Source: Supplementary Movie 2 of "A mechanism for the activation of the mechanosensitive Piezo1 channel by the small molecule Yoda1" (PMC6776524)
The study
The authors use molecular dynamics simulations, calcium imaging and patch-clamp recordings to look for where Yoda1, a known Piezo1 agonist, binds the mechanosensitive mouse Piezo1 channel, and they test point mutants in cultured cells.

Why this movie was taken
It is part of the calcium imaging of mutants. The cells are HEK293T-ΔPZ1 (endogenous Piezo1 expression abolished), co-transfected with mouse Piezo1 carrying the R2135A mutation, previously reported to abolish opening by membrane stretch, and with the calcium indicator GCaMP6m (shown in grey, brighter when calcium rises). Transfection is transient. Single panel, widefield epifluorescence, x20 objective, 1 frame per second for one minute, displayed at the same rate (the file repeats each image many times). 100 µM Yoda1 is added to the bath at t = 10 s, as a volume of 2x solution; a "Yoda1" label is printed in later frames. No clock or scale bar is mentioned.

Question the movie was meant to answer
Does the GCaMP6m signal in cells expressing the R2135A mutant change after Yoda1 is added, and if so, when and in which cells?

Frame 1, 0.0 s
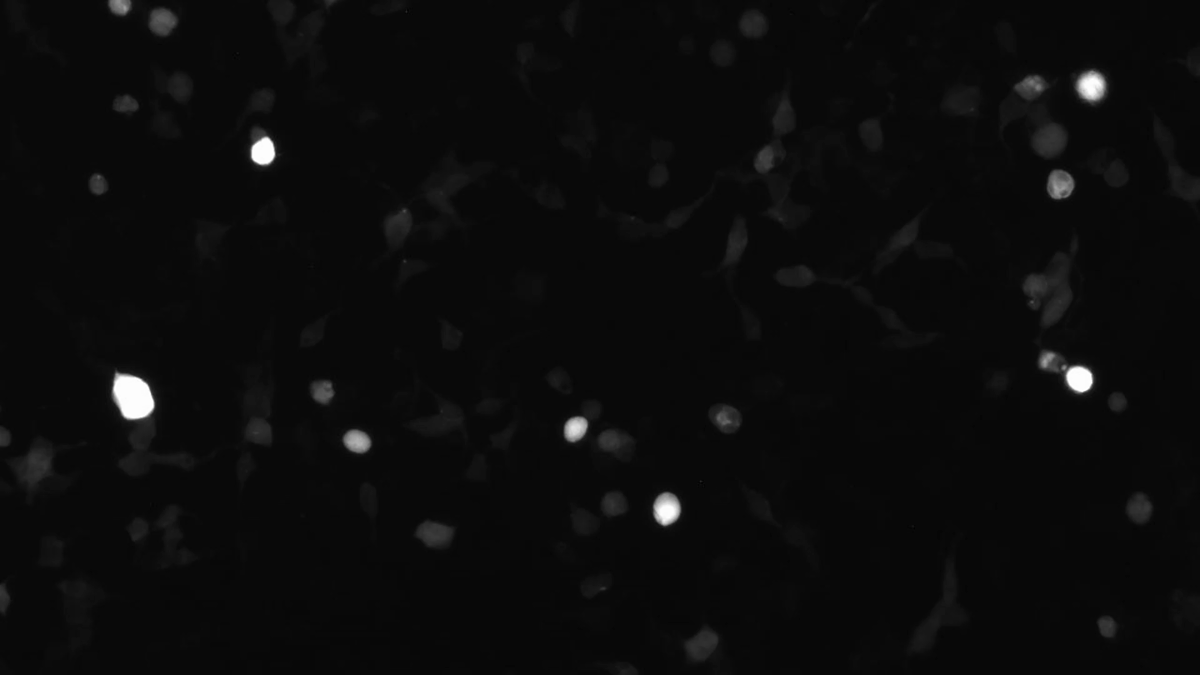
These are HEK293T cells without endogenous Piezo1, given back mouse Piezo1 carrying R2135A together with the calcium sensor GCaMP6m. Piezo1 is a trimeric cation channel that membrane tension normally opens. Resting cells keep cytosolic calcium near 100 nM, against millimolar levels in typical bath solutions, so open channels would admit calcium, which binds the sensor's calmodulin domain and raises its fluorescence. Yoda1 favours the open state of wild-type Piezo1. Because R2135A is reported to abolish stretch opening, the test is whether the agonist can still open this mutant.

Before Yoda1, most labelled cells appear to be at rest: the attached, spindle-shaped cells with long processes are barely above background, as expected for low calcium and modest sensor expression. A scattered minority, mostly rounded, are already very bright. They probably have high calcium from stress or loss of membrane integrity, or simply carry much more sensor; one frame cannot separate these. Some rounded cells also have patchy interiors with dark, vacuole-like areas, consistent with poor health. The brightest look saturated and could hide a further rise, so the dim, spread cells are the better reporters. GCaMP6m does not itself show which cells carry the mutant channel, since transient co-transfection varies from cell to cell.

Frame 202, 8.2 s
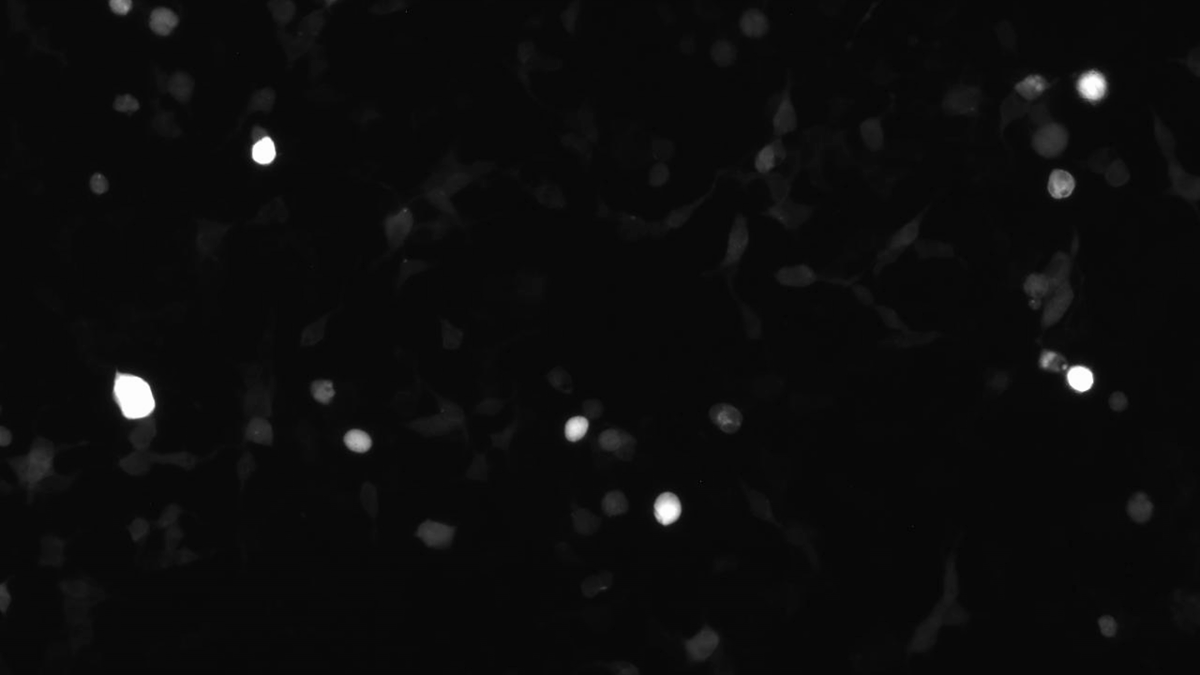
The cells hold a steady calcium level through these eight seconds before Yoda1 arrives. No cell, spread or rounded, brightens or fades beyond frame-to-frame flicker, so there are no visible spontaneous calcium transients, and any clear rise after 10 s can be judged against a flat baseline.

The very bright rounded cells also stay constant, which argues against their having been caught mid-transient. Lasting calcium overload or a large amount of sensor both remain possible, and saturation could mask small changes in the brightest ones. In the dim, spread cells, influx and removal by calcium pumps are evidently in balance. That fits R2135A channels that are mostly closed at rest, but does not prove it: a small constant leak matched by the pumps would look the same, and some of these cells may carry little mutant channel.

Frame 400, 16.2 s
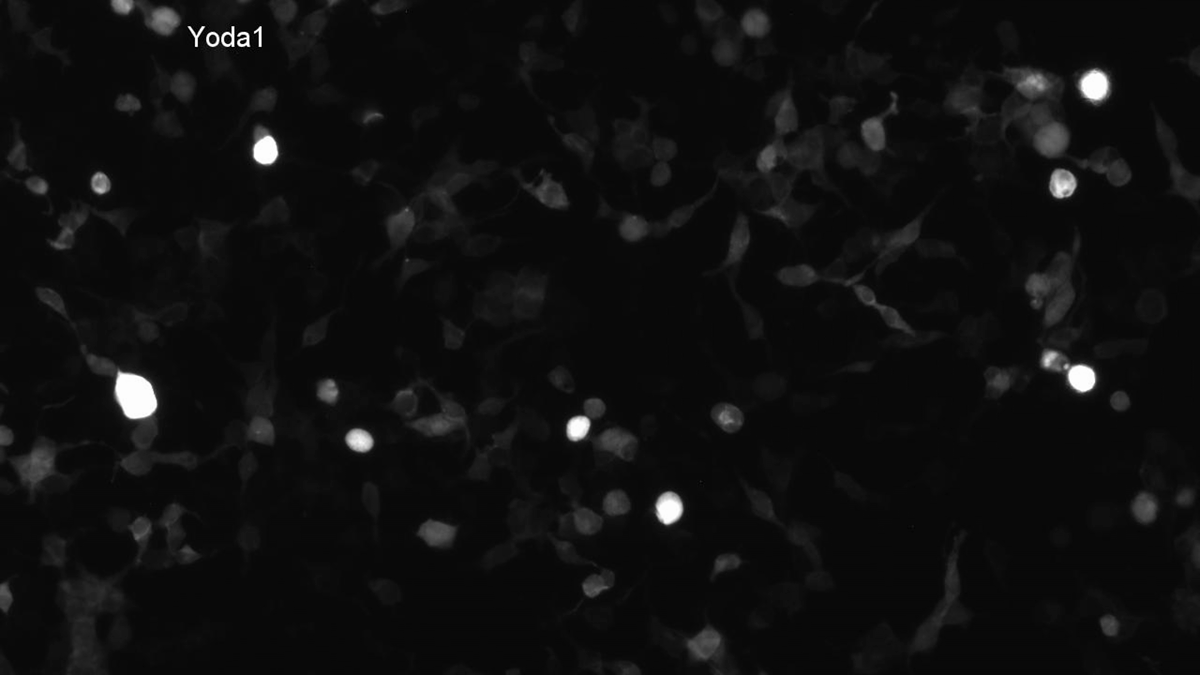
Cytosolic calcium is now rising in nearly every labelled cell whose signal is not already saturated, a few seconds after the nominal addition of Yoda1. The GCaMP6m signal stays flat through the image taken at about 12 s and first lifts in the next one, near 13 s. In that same image a few loosely attached rounded cells are pushed sideways, so the added solution is probably reaching them just then. Most cells show a clear rise by 14 to 15 s, and whole bodies and processes emerge that were almost invisible before.

The likely cause is calcium entry through R2135A channels opened by Yoda1, which would mean that losing stretch opening does not abolish the agonist response. Much of the apparent lag is then probably delivery, with calcium rising within a second or two of contact. Because flow and drug arrive together, a mechanical effect cannot be separated at onset. In other work Yoda1 raised calcium in Piezo1-transfected but not vector-transfected HEK cells (PMC4456433), though this movie has no such control.

The response is uneven: linked spindle cells more than triple their signal in places while some neighbours gain much less, probably reflecting differing channel expression. Rounded cells that were bright but not saturated also rise at once, so their sensor was not yet full of calcium. The saturated ones remain uninformative.

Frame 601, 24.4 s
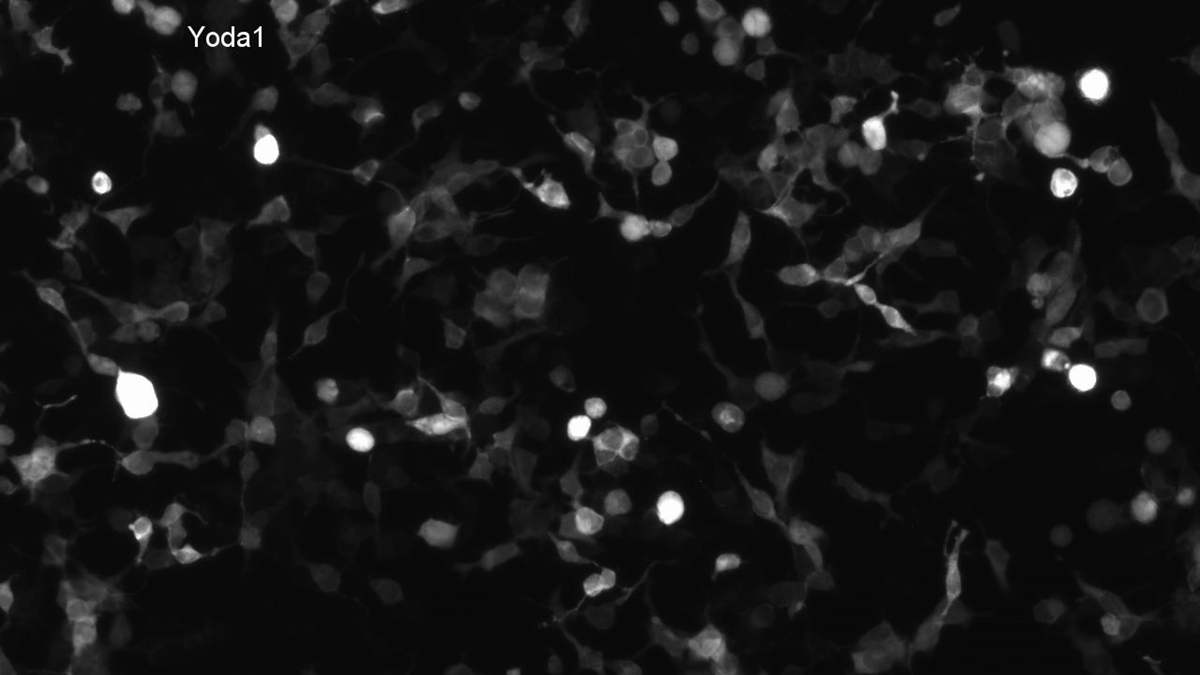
Calcium keeps climbing in almost all labelled cells, so Yoda1 seems to be driving sustained entry rather than a brief transient. Spread cells, clusters and thin processes that were nearly invisible at 16 s now stand out across the field, and the typical cell has about doubled its signal since then. The population climbs almost steadily, only somewhat faster after about 19 s as slower cells pick up. No responding cell clearly falls back, as expected if influx still outpaces the pumps. Such persistence makes a momentary fluid disturbance an unlikely sole cause. Release from stores is possible, although depleting them did not reduce Yoda1 responses of wild-type Piezo1 in other work (PMC4456433).

Cells rise throughout the field with no wave crossing it, which fits each cell responding to the drug in the bath. Some weak neighbours at 16 s were simply slower, probably because they carry fewer channels. In several clusters, rims and cytoplasm outshine rounded interiors, probably nuclei with less sensor.

Most unsaturated rounded cells brighten too, including one with patchy, vacuole-like areas that is now near the display limit. A few others, among them a patchy cell that the added fluid had shifted, gain only about a tenth or less over this interval, perhaps because they have few channels or are unhealthy.

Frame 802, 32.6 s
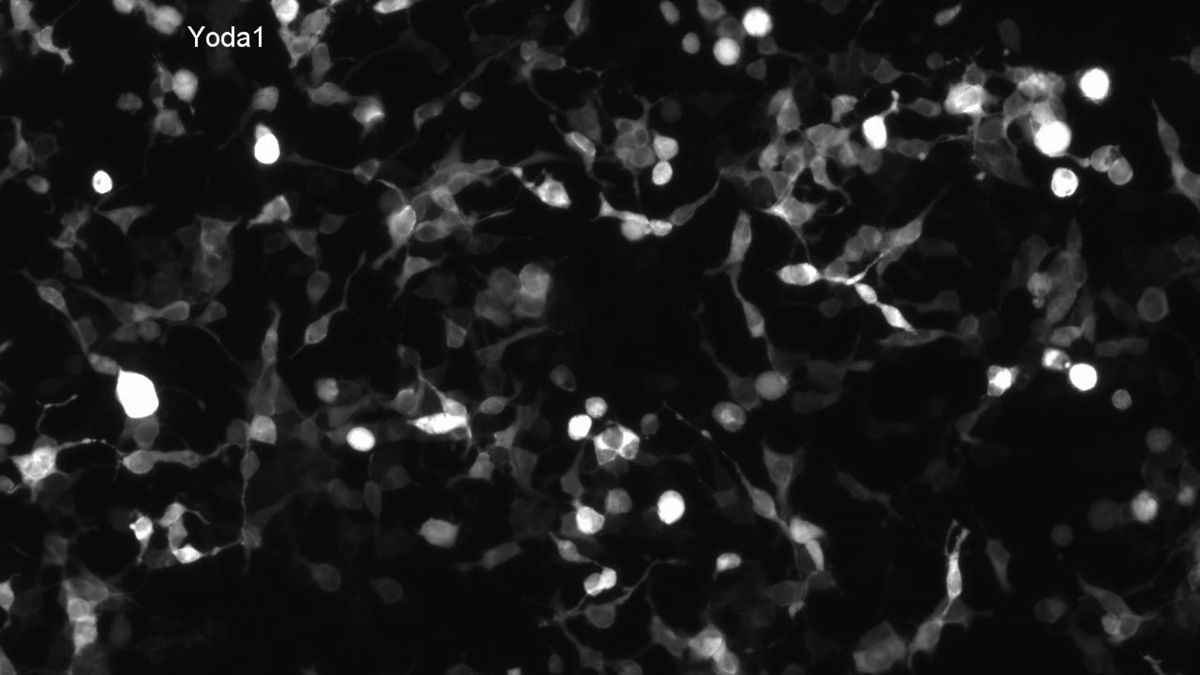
Calcium is still rising more than 20 s after Yoda1, but the cells now diverge: some keep climbing while others have nearly levelled off. The linked spindle cells brighten steadily until parts of them approach the display limit, and two rounded cells that were intermediate at 24 s become very bright. Roundness alone therefore does not mark a non-responder. A few faint spread cells and processes also emerge late, probably because low channel expression makes them slow to accumulate calcium.

Other cells, including a loose group of spread cells and several isolated rounded ones, change little. In these, pumps may have caught up with influx, the sensor may be full of calcium despite its low brightness, or there may be few channels.

I see no clear decay back towards baseline in responding cells, which fits continued agonist-driven entry through R2135A. Store release could contribute, and without channel-free control cells Piezo1 dependence remains an inference.

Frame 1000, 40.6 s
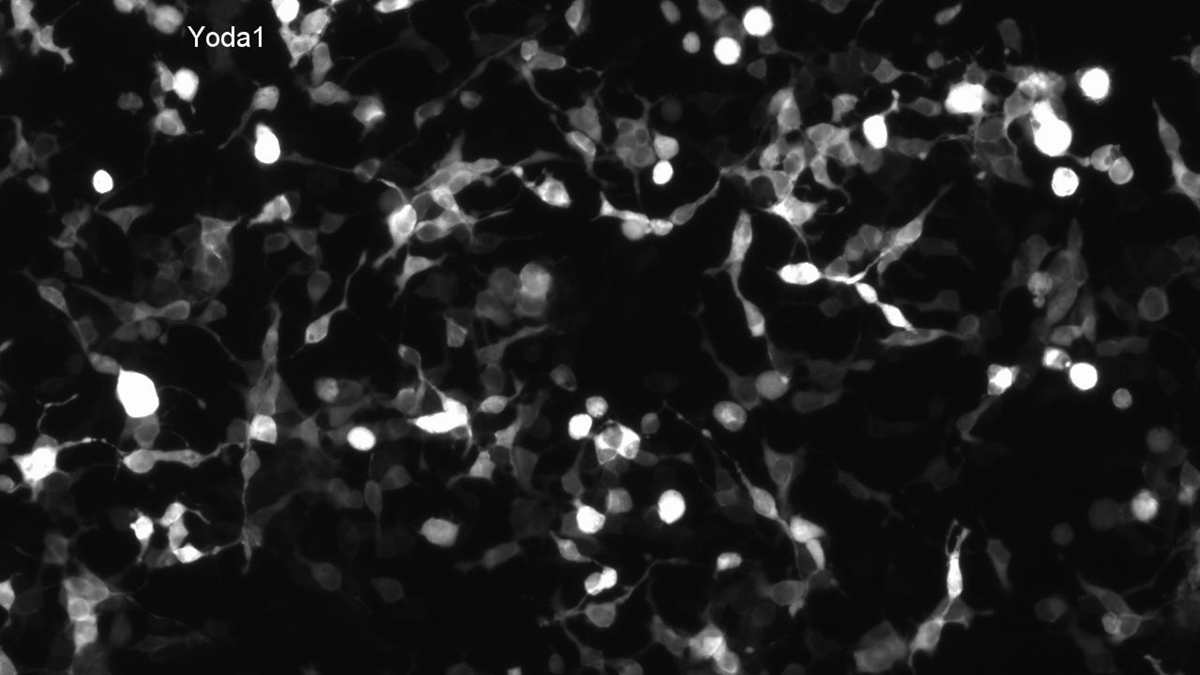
Calcium is still building up 30 s after Yoda1, now mostly as a slow, smooth climb in cells that had already responded. The star-shaped cell and the linked spindle cells reach the display limit over most of their bodies, so any further rise there is hidden. The spread cluster with overlapping processes, still mid-range for most of the interval, brightens throughout, as does a lone bipolar cell below it. Their GCaMP6m therefore was not yet full of calcium, and influx still exceeds removal.

The rise shows no spikes, oscillations or return to baseline. That fits R2135A channels held partly open by Yoda1 better than bursts of store release, although a slower store contribution remains possible. In wild-type Piezo1, Yoda1 is known to slow inactivation of mechanically evoked currents (PMC4456433); a similar effect here is a guess.

Few if any new responders appear. In a cluster of rounded cells the brightest member gains almost a third and then slows, while its dimmer neighbours are already nearly level. Touching cells under the same drug thus reach a plateau at different times and brightnesses, probably reflecting channel and sensor expression.

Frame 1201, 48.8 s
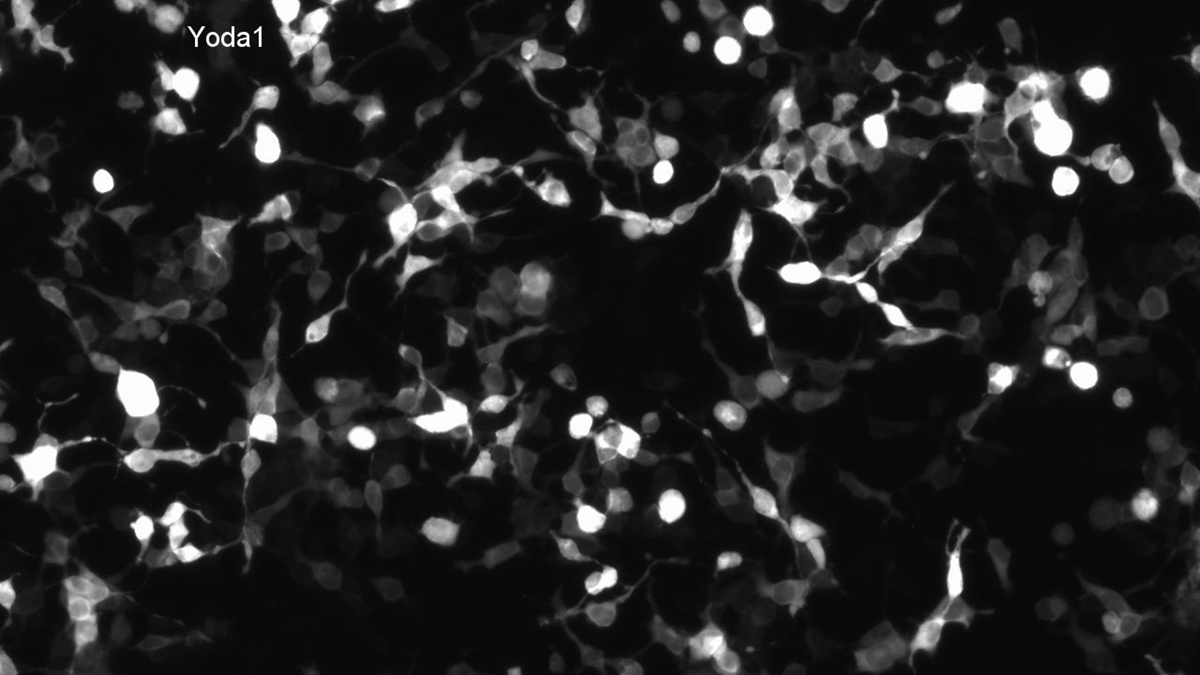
Calcium influx still exceeds removal in more than half of the unsaturated cells almost 40 s after Yoda1, although the population climbs at only about half its earlier pace. The spread cluster with overlapping processes and the bipolar cell below it brighten strongly, and parts of the cluster now reach the display limit. They are not alone: spindle cells, isolated rounded cells and a small cell beside the saturated star-shaped cell also gain. Slow pumping, or channels still being recruited by the drug, could explain these late climbs. Yoda1 solutions become opaque above about 20 µM (PMC4456433), so at 100 µM drug may still be reaching the membranes; the movie cannot separate these.

Other mid-range cells, including the rounded cluster, stay level below the display limit. Their plateau is therefore not a display artefact, though it could mean balanced fluxes or calcium-filled GCaMP6m.

No responder clearly decays or oscillates, which fits R2135A channels remaining active with Yoda1 present. The sensor reports accumulated calcium, not channel current, so a partial loss of channel activity could go unseen. Store-operated entry could also sustain calcium, and Piezo1 dependence still needs channel-free controls.

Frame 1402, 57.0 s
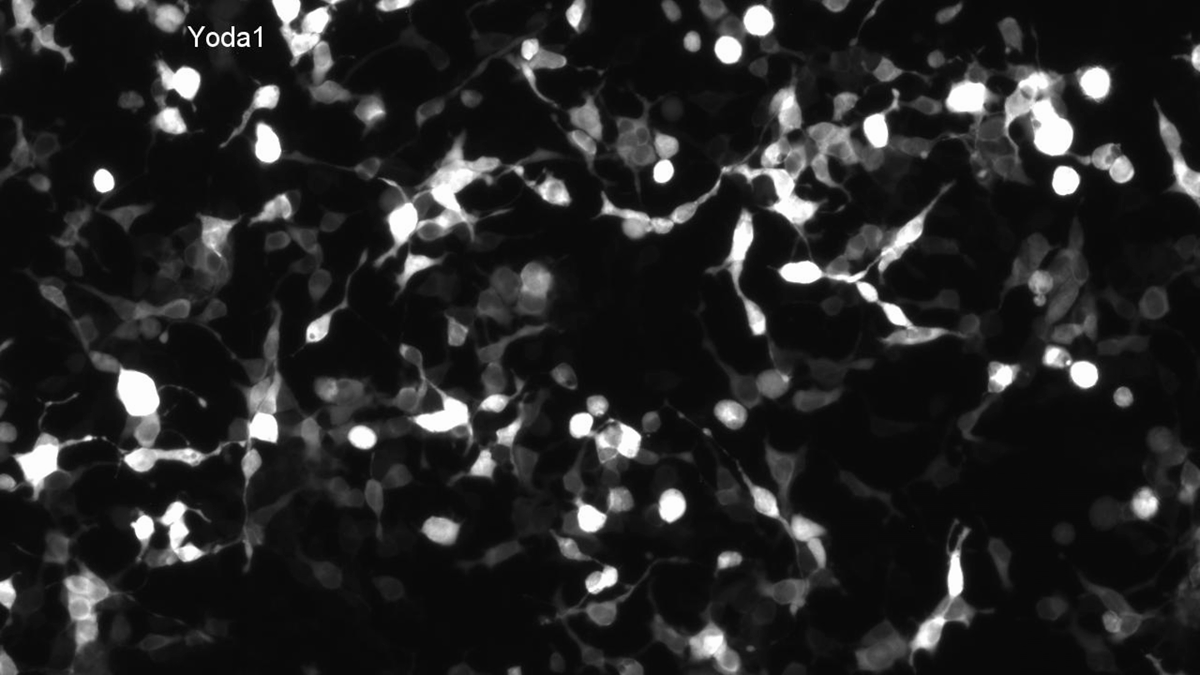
The cells now divide about evenly between those whose calcium has settled at a raised level and those still filling slowly, about 47 s after Yoda1. The climb continues in the spread cluster, the small triangular cell just below it and the bipolar cell further down, each gaining roughly a fifth or more where not saturated. It also continues in the last cell of the linked spindle group and in several isolated rounded cells. Other mid-range cells, such as the rounded cluster, hold level. In those, influx and removal have probably come into balance, although GCaMP6m filled with calcium would also look flat. The spread of timings, with the drug present for everyone, suggests that cells differ in how much channel, sensor or pumping capacity they have.

No responder clearly returns towards its pre-drug level, and no new responder clearly appears, so the rise is sustained.

Overall, practically every labelled cell that was not saturated at the start has risen after the addition, though by very different amounts. This suggests that R2135A leaves Yoda1 sensitivity at least partly intact despite the reported loss of stretch opening. Attributing it to the mutant channel still requires channel-free controls.

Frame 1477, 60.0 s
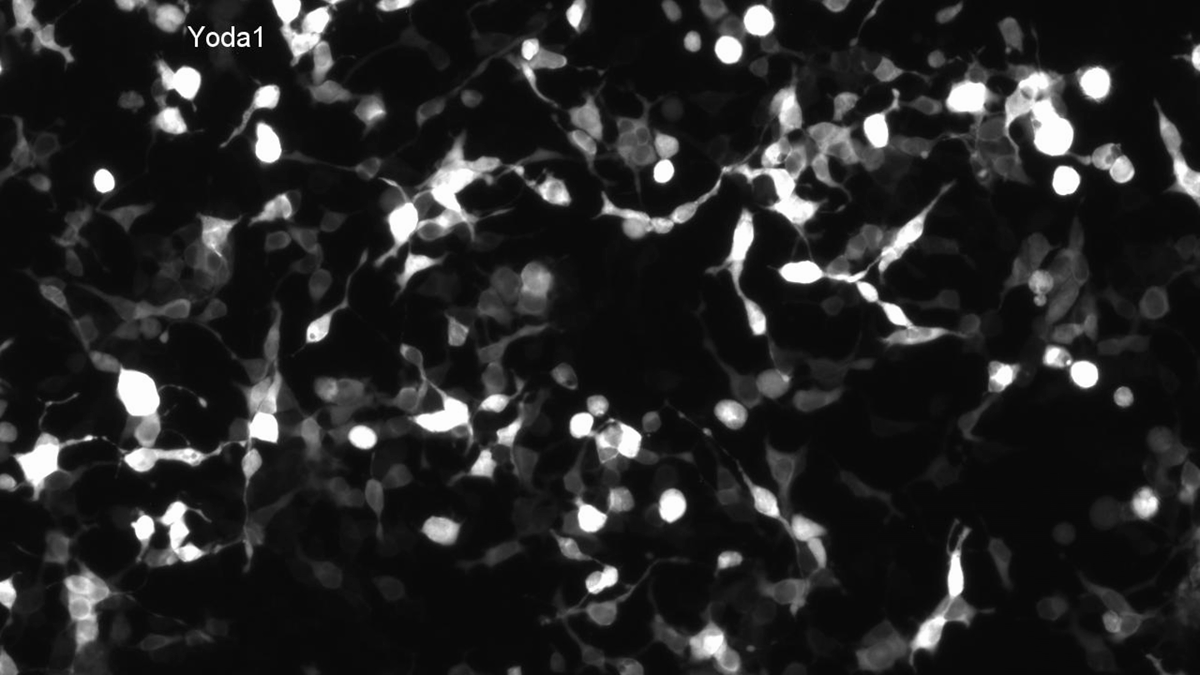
Cytosolic calcium stays raised through these last three seconds, and the slow climb has nearly, but not fully, stopped. Most cells hold level, while the triangular cell, the bipolar cell, the last cell of the linked spindle group and some rounded cells still gain a few percent. No new responder appears, and none clearly falls back. Three seconds is too short to show whether these cells are reaching their own plateau.

The movie therefore ends 50 s after Yoda1 with calcium still elevated. Continued entry through R2135A channels, nearly balanced by the pumps, is the likeliest reason, though calcium-filled GCaMP6m or store-operated entry would look similar. Cells that end faint cannot be called insensitive: those already visible before the drug have risen from their own baseline, and they may simply carry little channel or sensor.

The result fits a mutant that keeps at least some Yoda1 sensitivity. Whether that sensitivity is normal needs comparison with wild-type Piezo1, and proof that the channel causes it needs channel-free cells given the same addition.

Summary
HEK293T cells lacking endogenous Piezo1 were given R2135A mouse Piezo1 and GCaMP6m, which reports cytosolic calcium. Calcium rises when entry, or release from stores, exceeds removal by pumps. Before Yoda1, most spread cells were dim and steady, while a few mostly rounded cells were already very bright. After the nominal addition at 10 s nothing changed until about 12 s. Near 13 s a few loosely attached cells were pushed sideways, probably as the added solution reached them, and calcium began rising in the same second; most cells were clearly rising by 14 to 15 s. The population climbed at a nearly steady pace until about 35 s, with no wave across the field, then slowed. By 33 s responses had diverged: some cells had levelled off, while others, such as the spread cluster with overlapping processes, climbed until 57 s and a few still crept up at 60 s. Calcium stayed raised, with no clear decay or oscillation. The likeliest mechanism is Yoda1 opening R2135A channels, with sustained calcium entry gradually approaching balance with the pumps. Store release or store-operated entry could contribute, although depleting stores did not reduce Yoda1 responses of wild-type Piezo1 in other work (PMC4456433).

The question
Yes: GCaMP6m signal rises after Yoda1 in practically every labelled cell that is not saturated from the start. It is flat from 0 s to about 12 s, lifts near 13 s, is evident in most cells by 16.2 s, much stronger at 32.6 s, and sustained at 48.8 and 60.0 s. Spread cells, linked spindle cells, clusters and rounded cells respond, but unequally: from about one and a half times the starting signal in a small rounded cell to more than twenty times in some spread cells. The handful of cells saturated from the start cannot be judged. The movie answers when and where the signal changes clearly, apart from those cells. It only partly answers whether the mutant channel causes it, because channel-free and vehicle controls are absent, as is wild-type Piezo1 for comparing response size. Elsewhere, vector-transfected HEK cells did not respond to Yoda1 (PMC4456433), which favours a channel-dependent response.

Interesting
First, cells start almost together but fill at different speeds: cells reach half of their final displayed rise anywhere from about 18 to 40 s, and the spread cluster gains much of its signal after 33 s. Channel number per cell may set the rate. The staggering is clear, the cause a guess; tagging the channel and relating its level per cell to rise time would test it.

Second, some cells plateau at mid-range, below the display limit, without decaying. This could mean balanced fluxes or calcium-filled sensor. The plateau is fairly certain, the reason is not; ionomycin with high calcium at the end would show whether sensor capacity remained, and removing external calcium or blocking store-operated entry would identify the source.

Third, rounded cells that were bright but not saturated before Yoda1 gained visibly within the first second or two of the response. Their sensor therefore still had capacity, which favours abundant sensor or moderately raised calcium over complete calcium overload. The saturated cells may differ; a ratiometric indicator, a viability dye and channel-free cells would separate these.

Fourth, the rise begins in the same second as the fluid movement. Flow alone is unlikely to sustain it for 47 s, but only the same addition without Yoda1 would show how much it contributes at onset.

